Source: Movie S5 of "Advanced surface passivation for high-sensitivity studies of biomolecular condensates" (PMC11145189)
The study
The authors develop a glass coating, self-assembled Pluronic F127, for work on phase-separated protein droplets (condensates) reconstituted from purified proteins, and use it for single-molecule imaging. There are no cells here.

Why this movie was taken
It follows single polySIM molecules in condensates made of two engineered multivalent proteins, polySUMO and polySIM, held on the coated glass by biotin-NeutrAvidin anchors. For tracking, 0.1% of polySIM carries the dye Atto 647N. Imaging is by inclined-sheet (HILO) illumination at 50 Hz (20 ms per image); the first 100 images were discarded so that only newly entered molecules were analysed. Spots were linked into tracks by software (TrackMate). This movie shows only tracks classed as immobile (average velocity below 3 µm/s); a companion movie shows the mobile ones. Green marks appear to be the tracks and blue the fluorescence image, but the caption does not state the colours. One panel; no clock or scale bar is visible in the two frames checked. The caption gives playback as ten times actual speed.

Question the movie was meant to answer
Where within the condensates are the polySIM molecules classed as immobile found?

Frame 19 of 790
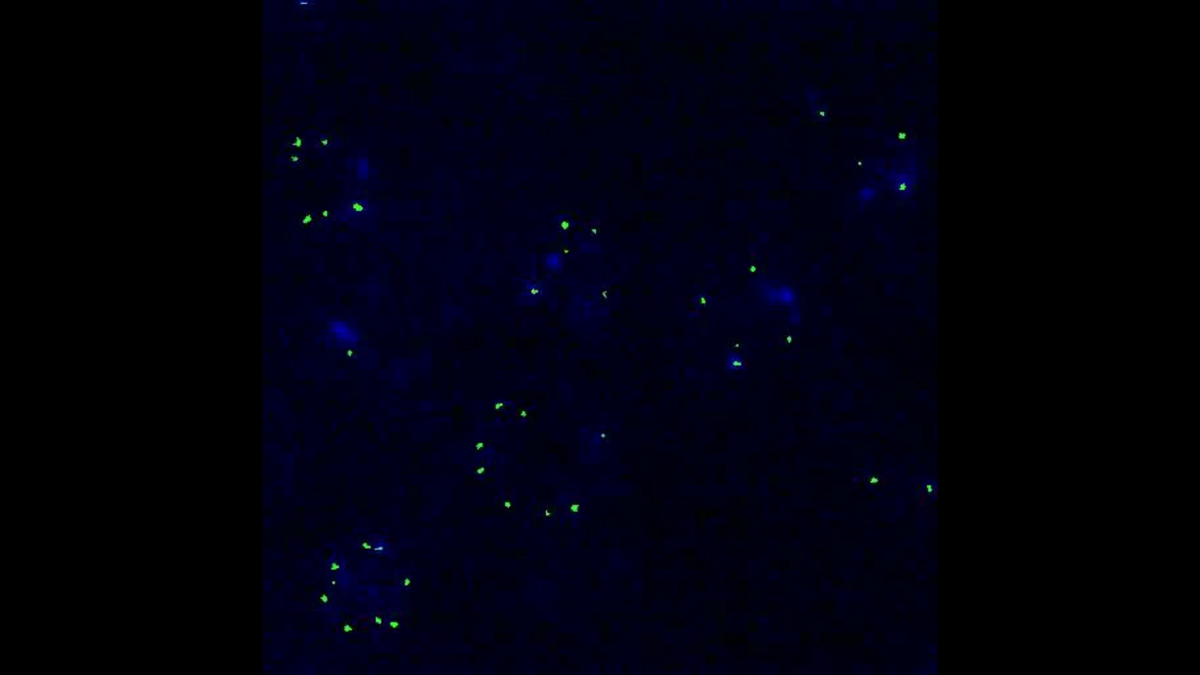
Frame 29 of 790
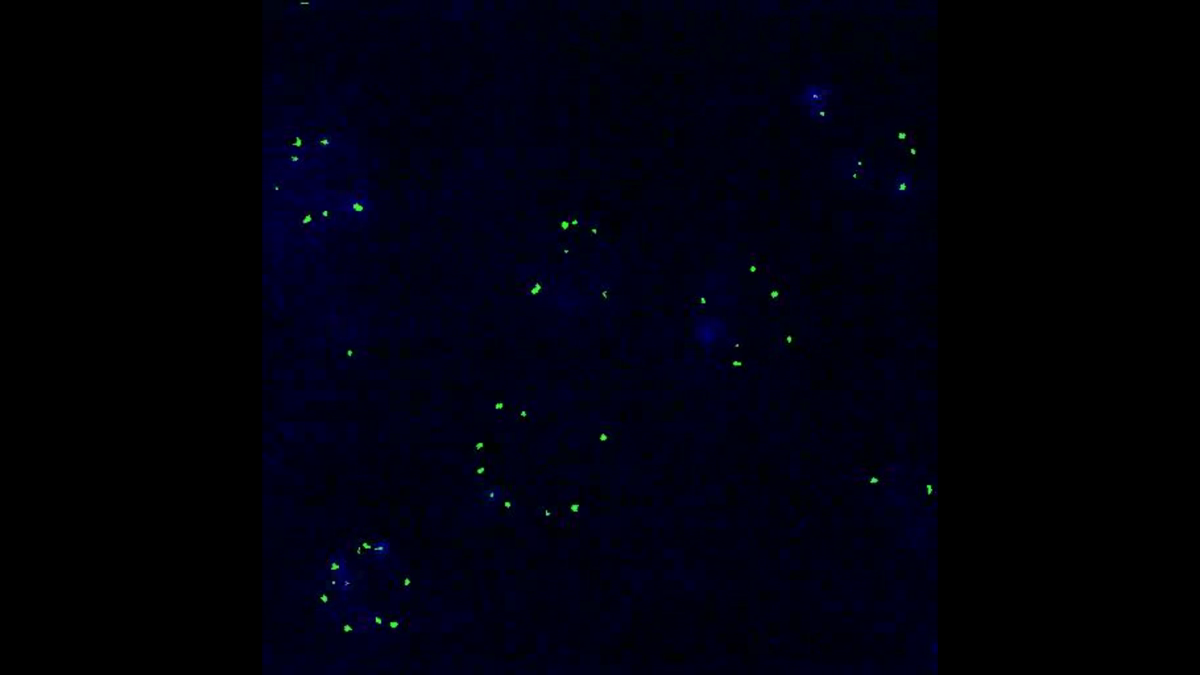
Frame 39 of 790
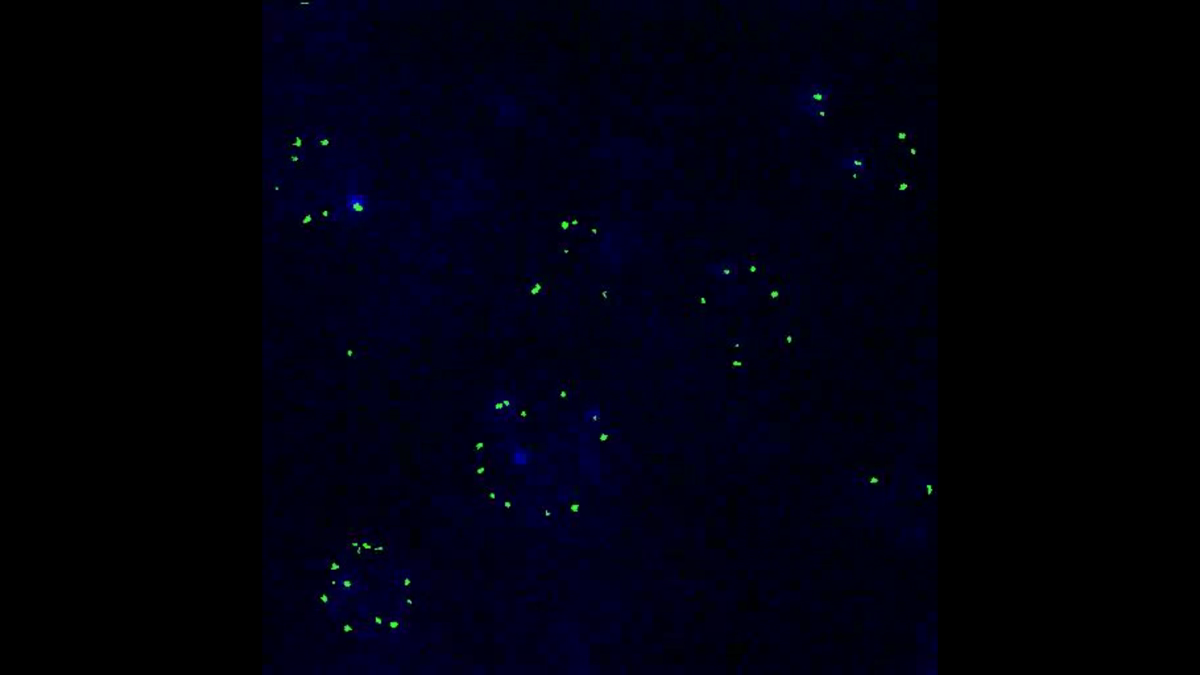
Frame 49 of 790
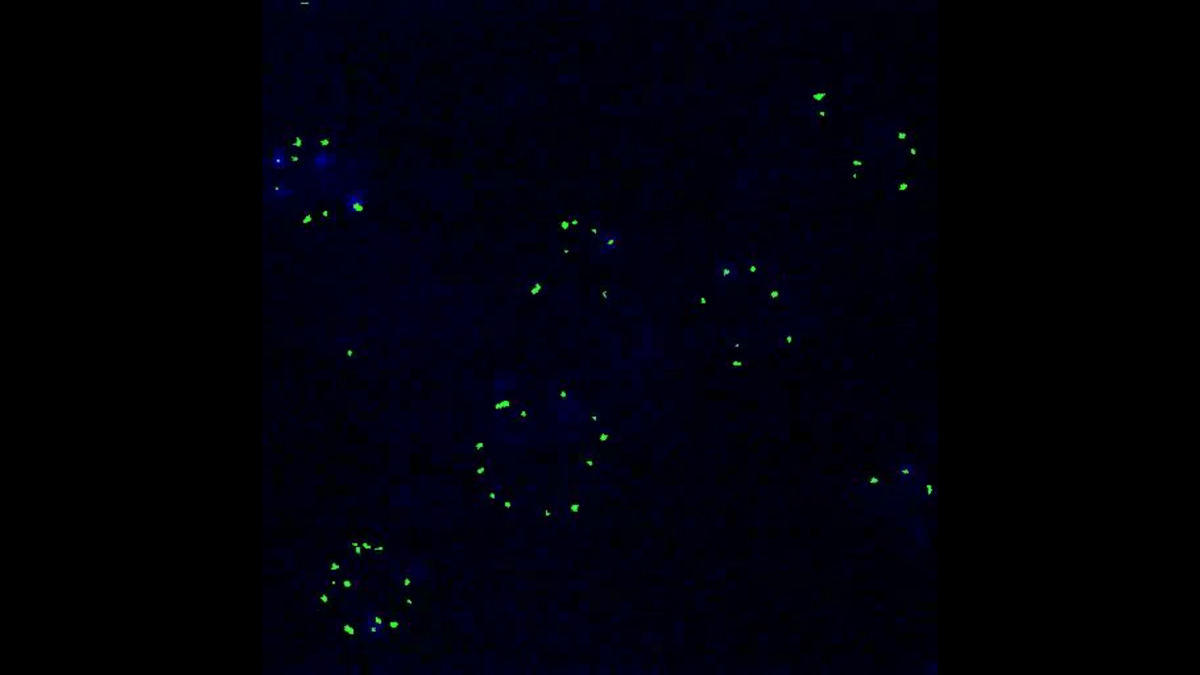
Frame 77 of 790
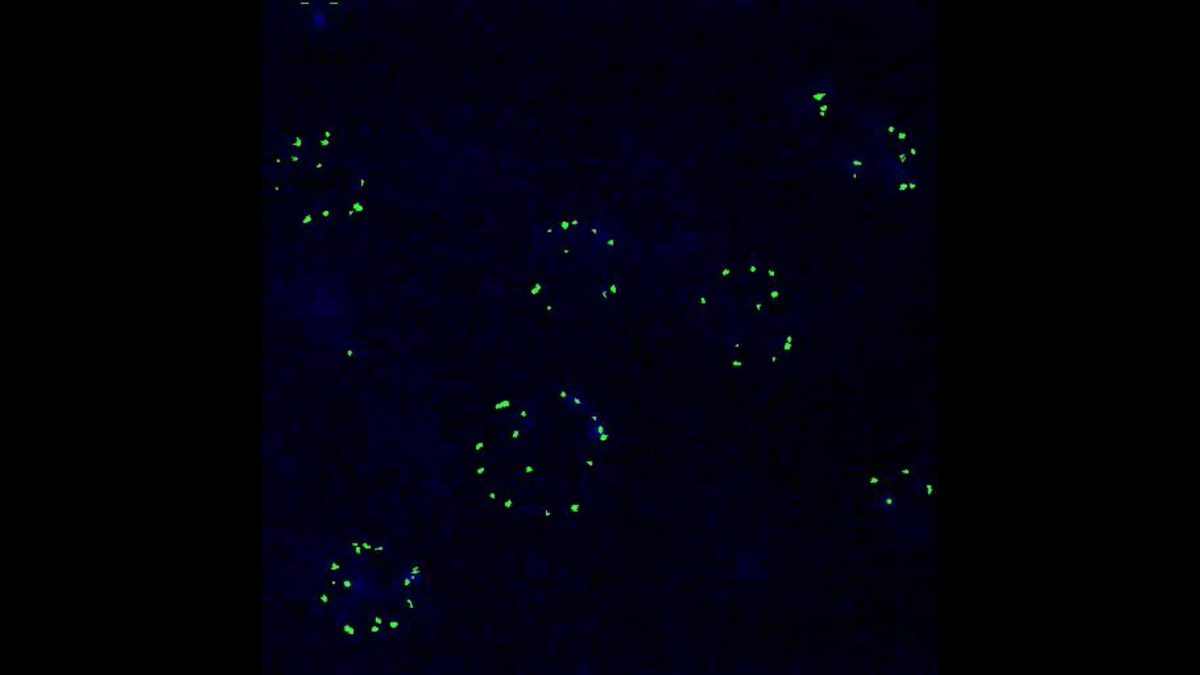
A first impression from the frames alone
Slow polySIM marks a thin shell of similar width in droplets of different size, and sidewall geometry could produce part of it. Seen: stops build narrow rings around sparser interiors in every droplet large enough to resolve, and the band does not clearly widen with droplet size. The notes report that mobile tracks cross the same interiors. Inference: a size-independent band fits an interfacial layer where polySIM is held or moves more slowly. An alternative the notes do not fully develop is that a molecule sliding up or down a steep droplet side moves partly along the optical axis. Its projected speed falls, so a speed cutoff could preferentially call sidewall molecules immobile even without binding. The two explanations predict different track shapes: a true hold is isotropic, while a sidewall slider is compressed radially and free along the rim.

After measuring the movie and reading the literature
Most droplet-edge stops are not sidewall sliding
In all seven measurable droplets, protein molecules that barely move gather in a narrow band at the edge, and their track shapes suggest that most are truly held there, while up to about a third may creep slowly along the surface.

The ring of stopped polySIM molecules is present in 7 of 7 measurable droplets: 68-81% of stops lie within 250 nm of the fitted edge, 3.7-6.9 times denser than inside. Median depth is 84-117 nm with no trend against radius (rho -0.11, p = 0.82), but seven points and 42-102 nm of edge-fit scatter cannot separate a fixed layer from one that scales with size. 'Does not clearly widen' stands; 'size-independent layer' is unproven.

What could not be tested comes first. There are no raw coordinates, no 3D tracks and no independent droplet label in the movie, and one field of view; S3 and S6 are the same recording. The cause of the hold is therefore untested.

The first reader suggested that sidewall geometry could produce part of the ring. Sliders should be squashed radially and free along the rim. Rim marks measure 34 nm radially and 36 nm tangentially, median log ratio 0.08 [0.00, 0.19], while mobile rim tracks in S6 show the effect clearly at 0.52 [0.32, 0.77]. Yet strict isotropy fails: 226 of 410 rim marks are longer tangentially, 39 strongly against 17 strongly radial, Wilcoxon p = 0.0002, with two of seven droplets significant alone. Stops away from the rim show no such excess, although the direct comparison is only p = 0.16. Mixture fits put sliders at 4-24% of rim stops, bounds 0-40%, depending on their diffusion coefficient; a rim made only of sliders is rejected by 64-499 log units. Merged neighbouring marks may account for some of this excess.

The speed cutoff itself adds a modest bias. Uniform diffusion in a sphere gives rim v centre immobile fractions of 0.62-0.69 v 0.57-0.64, 0.38 v 0.26-0.30, or 0.14-0.21 v 0.08-0.10, against roughly 0.72 v 0.30 in the movies. So geometry helps but does not make the ring.

The best explanation is a genuine hold for most rim stops, in a surface layer (about 70%). Binding is inference. The main surviving rival is capture at first contact: stops do not clearly march inwards (rho 0.08, p = 0.055), but the last quarter falls to 53% at the rim. Focal depth and layer thickness trade off, so thickness is unmeasured.

The source paper already reports the core finding in Fig. 5E-F; Fig. 4D shows the near-spherical droplets. Peripheral confinement is known elsewhere (PMC12047979; PMC10526803), as is projection bias (PMC3183067). What is added is a geometric control on these seven droplets that mostly supports the authors and leaves room for a minor sidewall share.

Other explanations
1. Sidewall sliding as the main cause: about 4%; all-slider fits fail. As a minority part, which is what the first reader actually proposed ('part of it'): about 55%; best fractions 4-24%, upper bounds 9-40%. Against: rim v non-rim difference is p = 0.16; merging of marks could mimic it.
2. Speed cutoff acting on uniform diffusion: about 4%; gives some contrast but too little. Only single-D models were simulated.
3. Entry bias: newly entered molecules are caught at first contact by sites that may be the same everywhere. About 20% as main cause of the ring. For: only new molecules are seen. Against: no clear inward march (rho 0.08, p = 0.055; the last quarter drops to 53% rim, which could be late filling or overlapping marks); S6 molecules reach the centre.
4. Shell projected through a finite focal depth: sharpens a real shell; trades with thickness in the fit.
5. Spot-quality filters: not tested.
6. Glass anchors: about 2%; droplets are near-spherical with a small contact patch under the centre (Fig. 4D; 161 degrees).

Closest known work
Nearest: PMC11145189 (source, opened): same ring, same data. Left as new: only the size and track-shape checks. PMC10888978 (preprint, opened): same claim. PMC12047979 (opened): FUS nanodomains that confine molecules converge to a peripheral shell on ageing; different protein, ageing. PMC10526803 (opened): mRNAs confined at granule borders in cells; no sidewall test. PMC12147158 (opened): mobile protein layer on coacervates, tracked at the droplet top to stay in focus. PMC11424094 (opened): theory of interface resistance by bouncing. PMC12262706 (opened): tethering and whole-condensate motion as tracking errors; cites the source. PMC3183067 (opened): projection on membrane tubes lowers apparent D by 25-50% and motion is split along and across the axis; same geometric idea, not condensates.

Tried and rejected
Monte Carlo shell fit timed out, replaced by binned fit. S6 rim anisotropy gave NaN, fixed in a check. Unrendered slider simulation overstates anisotropy; rendered versions used. My first claim that rim tracks are isotropic and the cutoff gives no contrast was too strong; a check narrowed both. Dwell times not used: median blob growth is 2 saved frames and the movie-to-camera frame relation is uncertain.

